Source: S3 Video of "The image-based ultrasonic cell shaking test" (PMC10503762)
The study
The authors grow live human osteosarcoma cells (MG-63) on a transparent PMMA strip with a PDMS well holding culture medium. The strip is glued at one end to a 20 kHz sonotrode and its length is tuned to resonate, so that the vibration of the substrate is passed to the cells. They film the cells through a microscope with an ultra-high-speed camera.

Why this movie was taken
It is an example of the cell imaging, here a group of cells rather than a single cell. No fluorescent marker is used; this is greyscale transmitted light with pulsed laser illumination, 40x objective, probably phase contrast (not stated for this clip). Excitation was at 20% sonotrode power, recorded at 500,000 frames per second (2 µs per frame; one vibration cycle lasts 50 µs). The printed clock runs from 0 to 118 µs. Scale bar 100 µm. Position along the strip and the vibration direction in the frame are not stated. Faint fixed rings, if seen, are laser interference artefacts.

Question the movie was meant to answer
How, if at all, do grouped cells move and change shape during ultrasonic vibration of their substrate, and does this differ between cells or between parts of a cell?

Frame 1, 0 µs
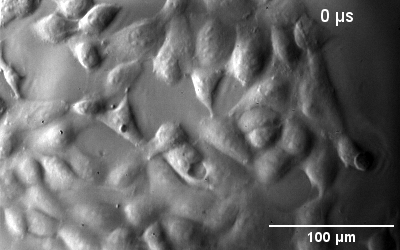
MG-63 osteosarcoma cells form an adherent, patchy layer here, with crowded cells touching their neighbours and bare substrate left in the gaps. Cells of this osteoblast-like line normally grip a surface through integrin adhesions, which connect to a contractile actin network. The nucleus and surrounding cytoplasm make a thicker, softly viscoelastic body above that anchored base, under culture medium. Shaking the substrate should therefore load the cells from below, while inertia and fluid drag act on the parts standing above it.

The experiment asks whether each cell simply rides with the substrate or lags and deforms, perhaps most in tall bodies or thin processes. The printed clock spans just over two vibration cycles, far too short for actin remodelling or migration, so any movement will be essentially passive mechanics.

At 0 µs the cells look attached and structurally intact. Several taper into processes, one is triangular with pointed corners, and others have thick central bodies with a shadowed side, a refractive relief rather than a direct height map. Round spots over a few cells could be vacuoles or dirt in the optical path, which only motion can separate. A dark, haloed round body about 16 µm across, at the layer's outer edge, may be a rounded or dying cell, a large bleb or debris. One frame cannot reveal motion or the phase of the vibration; it serves as the reference shape.

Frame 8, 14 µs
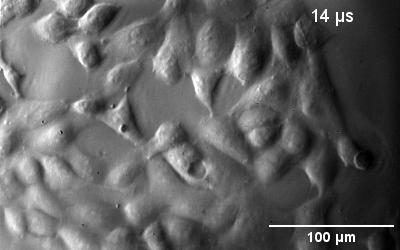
The MG-63 layer is already riding the substrate: over the first 8-10 µs the cells shift about 0.8 µm opposite to the direction the small tapered cell points, stop, then start forward again, ending about 0.5 µm behind their first position. This is one turning point of the vibration, at about 9 µs, and it nearly hides the motion when only the ends of the interval are compared. Cell bodies, tapered tips and the elongated neighbour all take the same path, so well-anchored cells are probably following their bases closely through adhesions and the actin network.

The dark round body at the layer's outer edge does not keep step. It creeps back about 0.7 µm and is still going that way at 14 µs, after the bright cell beside it has reversed. It is therefore probably held loosely, or raised off the substrate and driven largely through the medium. Water-like medium at 20 kHz is dragged along only within about 4 µm of a moving surface, so an object standing above that layer should swing less and later.

The spindle cell's middle also turns slightly later than its ends, a hint of small internal shear. This does not measure stiffness, because drag, inertia and attachment all contribute.

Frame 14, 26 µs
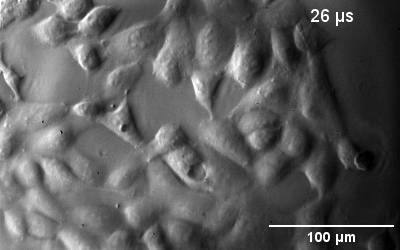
The MG-63 layer is now carried sideways by the substrate, about 2 µm in the direction the small tapered cell beside the central gap points. That cell's tip, the thick bodies above it and the elongated neighbour below all shift the same way, fastest near 21 µs at close to 0.2 m/s. Cells on both sides of the gaps move together with no clear change in outline or contact, so adhesions are probably transmitting the motion and the bodies largely follow their bases.

The dark round body at the layer's edge is the exception: it advances only about 0.4 µm while the cell beside it goes about 2 µm, so the two slide past each other by more than a micrometre. Weak anchorage, with the body driven mainly by the thin layer of moving medium, would explain this; a soft stalk to the neighbouring cell could do the same.

A swing of this size at 20 kHz implies peak accelerations above 2,000 g, yet no cell visibly detaches or tears. Several sharp dark specks do not follow the cells, so they are probably dirt in the optical path and say nothing about cell shape.

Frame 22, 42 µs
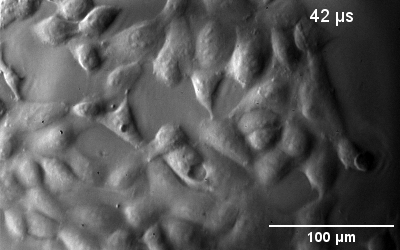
The MG-63 layer passes through the opposite turning point of the vibration: the cells advance about 0.6 µm more, stop near 34 µs, and fall back about 0.75 µm by 42 µs, so net progress is almost nil. Thick bodies, tapered tips and the elongated neighbour turn within about half a microsecond of one another.

Near a turning point velocity and fluid drag fall while acceleration peaks, so this is probably when inertia loads the cells most. Even so, the thick bodies do not overshoot their bases and neighbours stay in contact; adhesions and cortical actin are probably holding each of these cells as one viscoelastic unit. The spindle cell at the far side of the bare gap deforms a little: its ends turn near 34 µs but its middle turns about 2 µs later, a shear of roughly a third of a micrometre. Its thicker middle is probably less directly anchored than its ends.

The dark round body at the outer edge keeps moving forward about 0.7 µm and stops only near 40 µs, when the adjoining cell is already swinging back. This delay supports a loosely held body that the medium or a soft link drags along, rather than one carried rigidly by the substrate.

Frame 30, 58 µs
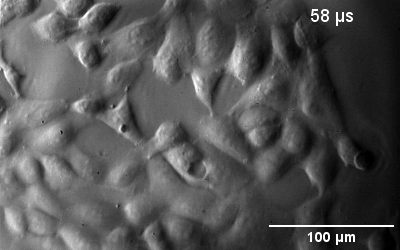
The MG-63 layer now swings back, riding the substrate about 2.2 µm opposite to its earlier displacement. The small tapered cell's tip, the thick bodies beside it, the elongated neighbour and the spindle cell across the bare gap all travel together, fastest near 46 µs and slowing to a stop by about 58 µs. This return supports the turning point seen between 26 and 42 µs and shows that the cells follow an oscillation rather than slide away.

The average speed, about 0.14 m/s with a peak near 0.19 m/s, fits a 20 kHz swing of about 1.5 µm amplitude. Passive transmission through adhesions and the cytoskeleton probably explains it, since thin tips and thick bodies cover the same distance and contacts persist.

The round body at the layer's edge moves back only about 0.9 µm and is still creeping when the cells stop. It trails as it did on the forward swing, so loose attachment looks likelier than a chance change of focus. The large dark spot over the triangular cell stays put while the cell's corner moves, so it is more likely optical dirt than a vacuole.

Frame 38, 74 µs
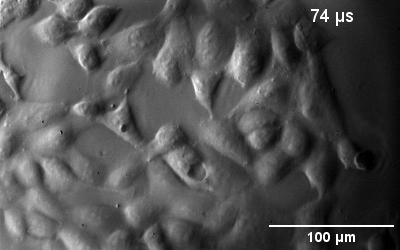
The MG-63 layer swings forward again, carried about 2 µm in the direction the small tapered cell points. That cell's tip, the triangular cell's corners, the elongated neighbour and the spindle cell across the bare gap all advance by similar amounts, slowly at first and mostly after about 64 µs. This places a turning point near 59 µs, one 50 µs cycle after the one at about 9 µs. By 74 µs the cells are back where they were near 24 µs, so the motion is repeatable, without obvious slip.

Thin tips and thick bodies still travel together and neighbours remain in contact, so adhesions and cytoskeleton are probably transmitting the substrate's motion passively.

The round body at the layer's edge ends almost where it began, because it is still moving backward until about 65 µs and only then follows the cells forward. Its halo moves with it, so it is a real object in the specimen and not fixed dirt. A body held by a soft link, or raised about one fluid layer above the surface, would show this reduced and delayed swing. The round inclusion in the large central cell keeps its shading once the cell's own ride is allowed for, so it shows no separate movement.

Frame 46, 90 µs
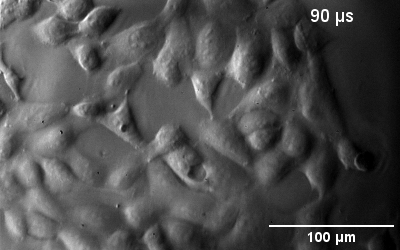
The MG-63 layer reaches the end of its forward swing and turns: the cells advance about 0.9 µm more, stop near 84 µs, and have already come back about 0.4 µm by 90 µs. The small tapered cell's tip, the spindle cell across the gap and the triangular cell's upper corner all finish only about half a micrometre ahead of where they were at 74 µs. This repeats the turn at 34 µs one cycle later and supports a repeating ride on the substrate over slip or drift.

Inertial loading should again be near its maximum while speed is low. Thick bodies turn with thin processes and contacts persist, so adhesions and the cytoskeleton probably keep most cells moving as one unit. The spindle cell's middle again turns about 2 µs after its ends, so this small shear is a repeatable property of that cell and not a passing disturbance.

The loosely held round body at the layer's edge is still moving forward while its neighbour turns, gaining about 0.8 µm and reaching its own limit only at about 90 µs. The same delay in both cycles argues for elastic or fluid-driven lagging rather than progressive detachment.

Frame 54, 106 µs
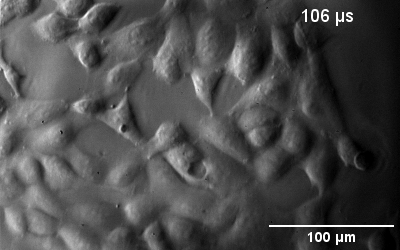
The MG-63 layer swings back again, carried about 2.5 µm opposite to the direction the small tapered cell points. That cell's tip, the spindle cell across the gap, the rounded cell facing it and the triangular cell's upper corner all travel similar distances, fastest around 96 µs and slowing toward 106 µs. This repeats the 42-58 µs return roughly one cycle later, which supports elastic-like following of the substrate rather than accumulating slip.

The average speed of about 0.15 m/s again fits an amplitude of about 1.5 µm, so the swing is neither growing nor dying away. Adhesions and actin are probably carrying this load passively. Faint strands below the rounded cell, possibly retraction fibres, travel with the layer and persist without visible rupture.

The large dark spot on the triangular cell again stays put as the cell moves beneath it. The round body at the layer's edge returns only about 0.8 µm, a third of its neighbour's travel, and it leaves its forward limit late. The repeated pattern argues against progressive damage and favours a body that is only weakly coupled to the moving surface.

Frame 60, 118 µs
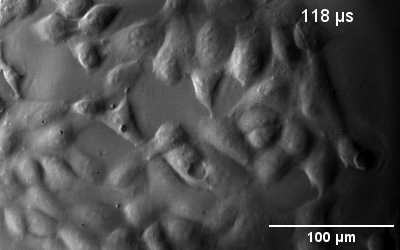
The MG-63 layer passes through another turning point and begins its next swing. The cells stay nearly stationary around 108-110 µs, then move about 0.9 µm in the direction the small tapered cell points. That cell's tip, the spindle cell across the gap and the triangular cell's upper corner start forward within about a microsecond or two of each other. This turn falls one 50 µs cycle after the one near 59 µs, which again favours repeatable riding on the substrate over accumulating slip.

Across a little more than two cycles, most tall bodies and thin processes share the same travel and timing, and no contact visibly breaks. Adhesions and the cytoskeleton probably move these cells almost as one unit. There are exceptions: the spindle cell's middle trails its ends by about 2 µs, and the small compact cell beside the triangular one trails the layer by about 1 µs. The round body at the layer's edge is still creeping backward until about 115 µs while its neighbour moves forward. Cell parts therefore do differ, most where the hold on the substrate is probably weakest.

Motion along the optical axis would be missed, and two cycles cannot show fatigue, signalling or later detachment.

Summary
MG-63 cells probably grip the substrate through integrin adhesions linked to actin, and the bodies above ride passively on that base. The layer oscillates sideways as a smooth wave with a 50 µs period. Cells move back until about 9 µs, forward until about 34 µs, back until about 59 µs, forward until about 84 µs, back until about 109 µs, then forward again.

Total travel is about 3 µm, an amplitude near 1.5 µm, giving peak speeds near 0.19 m/s and accelerations of about 2,400 g. Most tapered tips, thick bodies and neighbours share this motion without visible tearing, detachment or accumulated slip, and drift over the movie is about 0.1 µm or less. One round body at the layer's edge swings only about 0.55 µm and turns 6-7 µs late. The movie spans less than 2.5 cycles, so active remodelling is not tested.

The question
Largely answered for motion in the image plane. Grouped cells oscillate together: most bodies and tips travel within about 0.1 µm of each other and turn within about half a microsecond, so most cells hardly deform. Differences do exist. The middle of the spindle cell trails its ends by up to 2 µs, a shear of about a third of a micrometre, and the small compact cell beside the triangular one trails the layer by about 1 µs. The edge body lags most, moving relative to its neighbour by about 1.2 µm each way. In another clip from this study a single cell's body swings only about half as far as its tips and about 6 µs late, so this group is comparatively stiffly coupled. Motion along the optical axis remains possible. No confirmed substrate mark was followed here, so close following of the strip is inferred, not measured.

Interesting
1. The dark, haloed edge body moves with about a third of the layer's amplitude, 6-7 µs late, in both cycles. Its halo moves with it, so it is not fixed dirt. It is probably a rounded or dying cell, or debris, held by a soft link or raised by about the 4 µm depth to which 20 kHz motion penetrates water; the amplitude and delay fit either. Moderate to high confidence in the lag, low in the identity. Test with a viability dye, focus stacks and beads at known heights.

2. Two rounded cells sit tightly paired across a narrow cleft, perhaps daughters after division. Low to moderate confidence, since overlapping neighbours could look alike. Rounded cells often adhere less, yet this pair moves with the layer's amplitude and timing. Test with prior time-lapse, a midbody stain and vinculin imaging.

3. Slender tips and faint strands, possibly retraction fibres, persist through the cycles, and the spindle cell's ends turn before its middle. Strong anchorage at the ends could explain this, though fibre identity and adhesion sites are not reported here. Test by imaging paxillin and actin, then tracking bodies and tips with and without integrin blocking or actin disruption.

